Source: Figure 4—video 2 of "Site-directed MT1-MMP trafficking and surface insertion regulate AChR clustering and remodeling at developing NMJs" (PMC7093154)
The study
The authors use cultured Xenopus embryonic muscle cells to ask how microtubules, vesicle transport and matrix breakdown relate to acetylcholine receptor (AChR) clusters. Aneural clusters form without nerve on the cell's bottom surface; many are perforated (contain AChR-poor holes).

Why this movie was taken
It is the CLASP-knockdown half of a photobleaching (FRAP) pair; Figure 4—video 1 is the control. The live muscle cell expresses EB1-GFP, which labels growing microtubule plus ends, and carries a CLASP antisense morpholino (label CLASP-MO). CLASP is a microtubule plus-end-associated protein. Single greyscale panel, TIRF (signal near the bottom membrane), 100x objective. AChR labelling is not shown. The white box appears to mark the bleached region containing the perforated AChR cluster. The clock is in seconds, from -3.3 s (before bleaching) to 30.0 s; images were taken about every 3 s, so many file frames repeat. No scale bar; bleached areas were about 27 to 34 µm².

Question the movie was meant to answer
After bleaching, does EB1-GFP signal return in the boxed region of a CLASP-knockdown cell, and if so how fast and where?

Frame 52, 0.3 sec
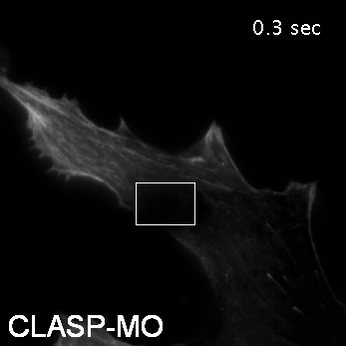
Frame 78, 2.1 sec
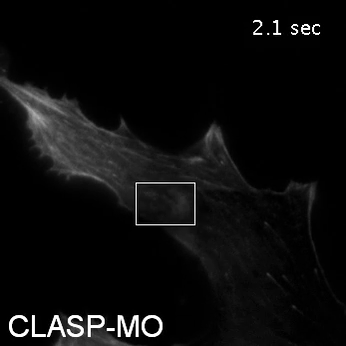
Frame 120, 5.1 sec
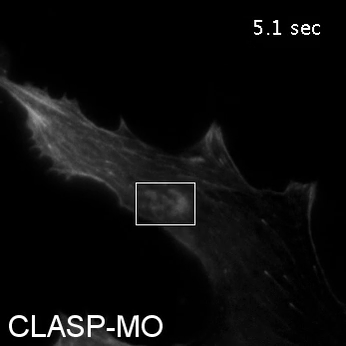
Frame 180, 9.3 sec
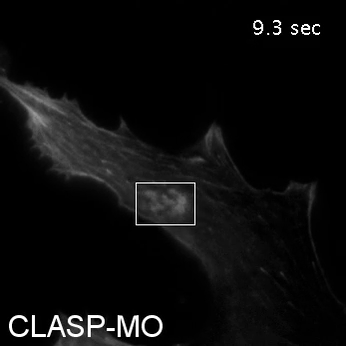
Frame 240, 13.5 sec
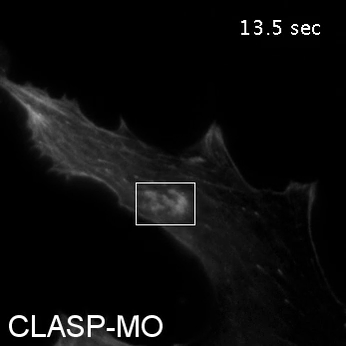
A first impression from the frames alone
Lobes, gaps and nearby cytoplasm recover by the same fraction on the same schedule. Seen and recorded in the notes: all three regain about a third by 5.1 s, half by 9.3 s and three fifths by 21.9 s. A tightly bound pool should lag behind its soluble supply, and none does visibly. Inference: in this cell the recovery half-time of about 4-5 s reports supply of fluorescent EB1 from the rest of the cell, not residence at the cluster. A CLASP effect on capture could therefore be present yet invisible to this assay, and cell geometry or bleach spread could produce a false one.

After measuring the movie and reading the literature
Cluster refilling partly tracks supply from the cell
In two bleached muscle cells, the tip-tracking protein EB1 returned to bright and dim parts of a receptor cluster almost together while the rest of the cell dimmed, which suggests, but does not prove, that recovery time reflects delivery of unbleached protein more than how tightly the cluster holds it.

Two limits come first. The decisive tests, a smaller bleach spot and a soluble GFP, do not exist in these files. The test that could be run, whether the lobe-to-cytoplasm ratio is flat, came out against the finding in 2 of 2 cells.

EB1 rides growing microtubule tips and is also soluble. If clusters held it firmly, bleached EB1 should be replaced slowly there after the surrounding fluid had refilled. The first reader saw no such delay.

Half of that holds, in 2 of 2 cells. Bright lobes and dim gaps return nearly together (CLASP-knockdown 0.35 and 0.39 at 5.1 s, 0.58 and 0.59 at 21.9 s), and half-time does not depend on brightness once position is allowed for. Blur helps this equality. The other half fails. Cytoplasm beside the box was bleached only to 0.25 and stays ahead (0.49, then 0.74). In the knockdown cell the fine bright pattern trails its local mean for several seconds.

The interpretation survives in weaker form. In the knockdown cell the total is flat near 0.71 while far regions fall from 0.98 to 0.73, and the surroundings settle at 0.73-0.76: the cluster draws on a finite pool. A simulation fits this cell best with exchange at 0.5-1 per second and worse at 0.1-0.2. EB1-GFP at single tips in HeLa recovers in 0.24 s. Against it, the box stops at 0.85 (knockdown) and 0.70 (control) of whole-cell level, so a slow or lost fraction is possible, and the control fits the model poorly.

The warning about confounding is visible in this pair. The bleach removed 24-29% of total fluorescence in the knockdown cell and 41-46% in the control, depending on cell mask; 35% and 62% of the loss lay outside the box. Uncorrected 30 s recovery is 0.62 in the knockdown and 0.41 in the control, the reverse of the published averages; the control never reaches 50%. Against each cell's own plateau, half-times are 3.3 s (control) and 4.2 s (knockdown), the published direction. Whole-cell correction also leaves the control lower, so depletion does not explain all of the gap. Methods vary bleach duration from 0.13 to 4.5 s and state no whole-cell correction. One cell per condition cannot test the published difference, which rests on 18 and 14 cells. Whether a CLASP effect is hidden or falsely produced is untested.

The nearest work, at focal adhesions, used two beam sizes and adjacent-cytoplasm measurements. What is new is only the application to EB1 at receptor clusters, in two cells.

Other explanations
1. Mixed: supply plus a slower or non-exchanging bound fraction that materially shapes the curve. For: CLASP-MO pattern lag; box shortfall against surroundings in 2 of 2 cells. Against: no lag after about 4 s in the control, and the shortfall may be pre-bleach baseline drift. About 23%.

2. Binding-limited (residence of 5 s or more sets the half-time). For: pattern lag in 1 of 2 cells. Against: lobes/gaps alike and no brightness effect in 2 of 2 cells; 0.1-0.2 per s fits poorly; tip exchange 0.24 s elsewhere. About 12%.

3. Lobe-gap equality as an optical artefact (a contributor, not exclusive): gaps (95 grey) carry blurred light from lobes (172 grey). Partly true; the slope analysis avoids additive haze and is where the lag appears.

4. Incoming microtubule tips. Against: the pattern correlates 0.91 with pre-bleach at 5.1 s, while comets move about 0.1-0.2 um/s, about 1 um in 5 s. Not separately tested inside the cluster.

5. Imaging bleach or drift. Post-bleach totals are nearly flat. Pre-bleach box signal falls 10% (CLASP-MO) and 21% (control) in 3 s, which softens all fractions.

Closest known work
NEAREST, PMC2627934 (opened): focal-adhesion FRAP that separates exchange from attenuated diffusion by two beam sizes and a gradient in adjacent cytoplasm. Same question, with the control missing here; differs in proteins and structure, and finds slow exchange of 4-9 s, a reminder that slow exchange at such sites is possible.
PMC4791250 (opened): EB1-GFP FRAP on single microtubule ends, half-time 0.24 s, corrected for cytoplasmic background and decay. Same protein; differs in bleach size, cell type and absence of a cluster.
PMC6451077 (opened): diffusion and binding with finite bleaching and imaging bleach; method only.
PMC9105003 (opened): review, diffusion-limited versus reaction-limited FRAP.
PMC4936743, PMC3415426 (not opened): varied bleach area; imaging bleach.
LEFT AS NEW: only the application to EB1 at AChR clusters, in two cells, and the measured unequal depletion between the paper's paired movies. None found in searches 17, 18, 21, 22, 27, 34, 35, 36, which cover open papers by title and abstract.

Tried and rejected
A first half-time map was spoiled because temporal smoothing let the 'Photo-bleach' lettering of the 0.0 s image leak into the 0.3 s image; redone without it, and a check's half-times are not used. Pedestal subtraction at the first images gives unstable ratios (control -1.9). A possible splice at frames 249/251 is just an extra file refresh; the clock runs normally. Diffusion coefficients are not reported: pixel size is uncertain (about 0.107 um/px if the boxes are the stated 27-34 um2, about 0.14 by eye from the Fig. 4F bar). A fixed-threshold comparison shows almost no recovered pixels in either movie, so it illustrates threshold sensitivity but does not reproduce the control/CLASP-MO difference in the Fig. 4F merge. Saturation is small (0.7% and 2.2% of box pixels in the first image).

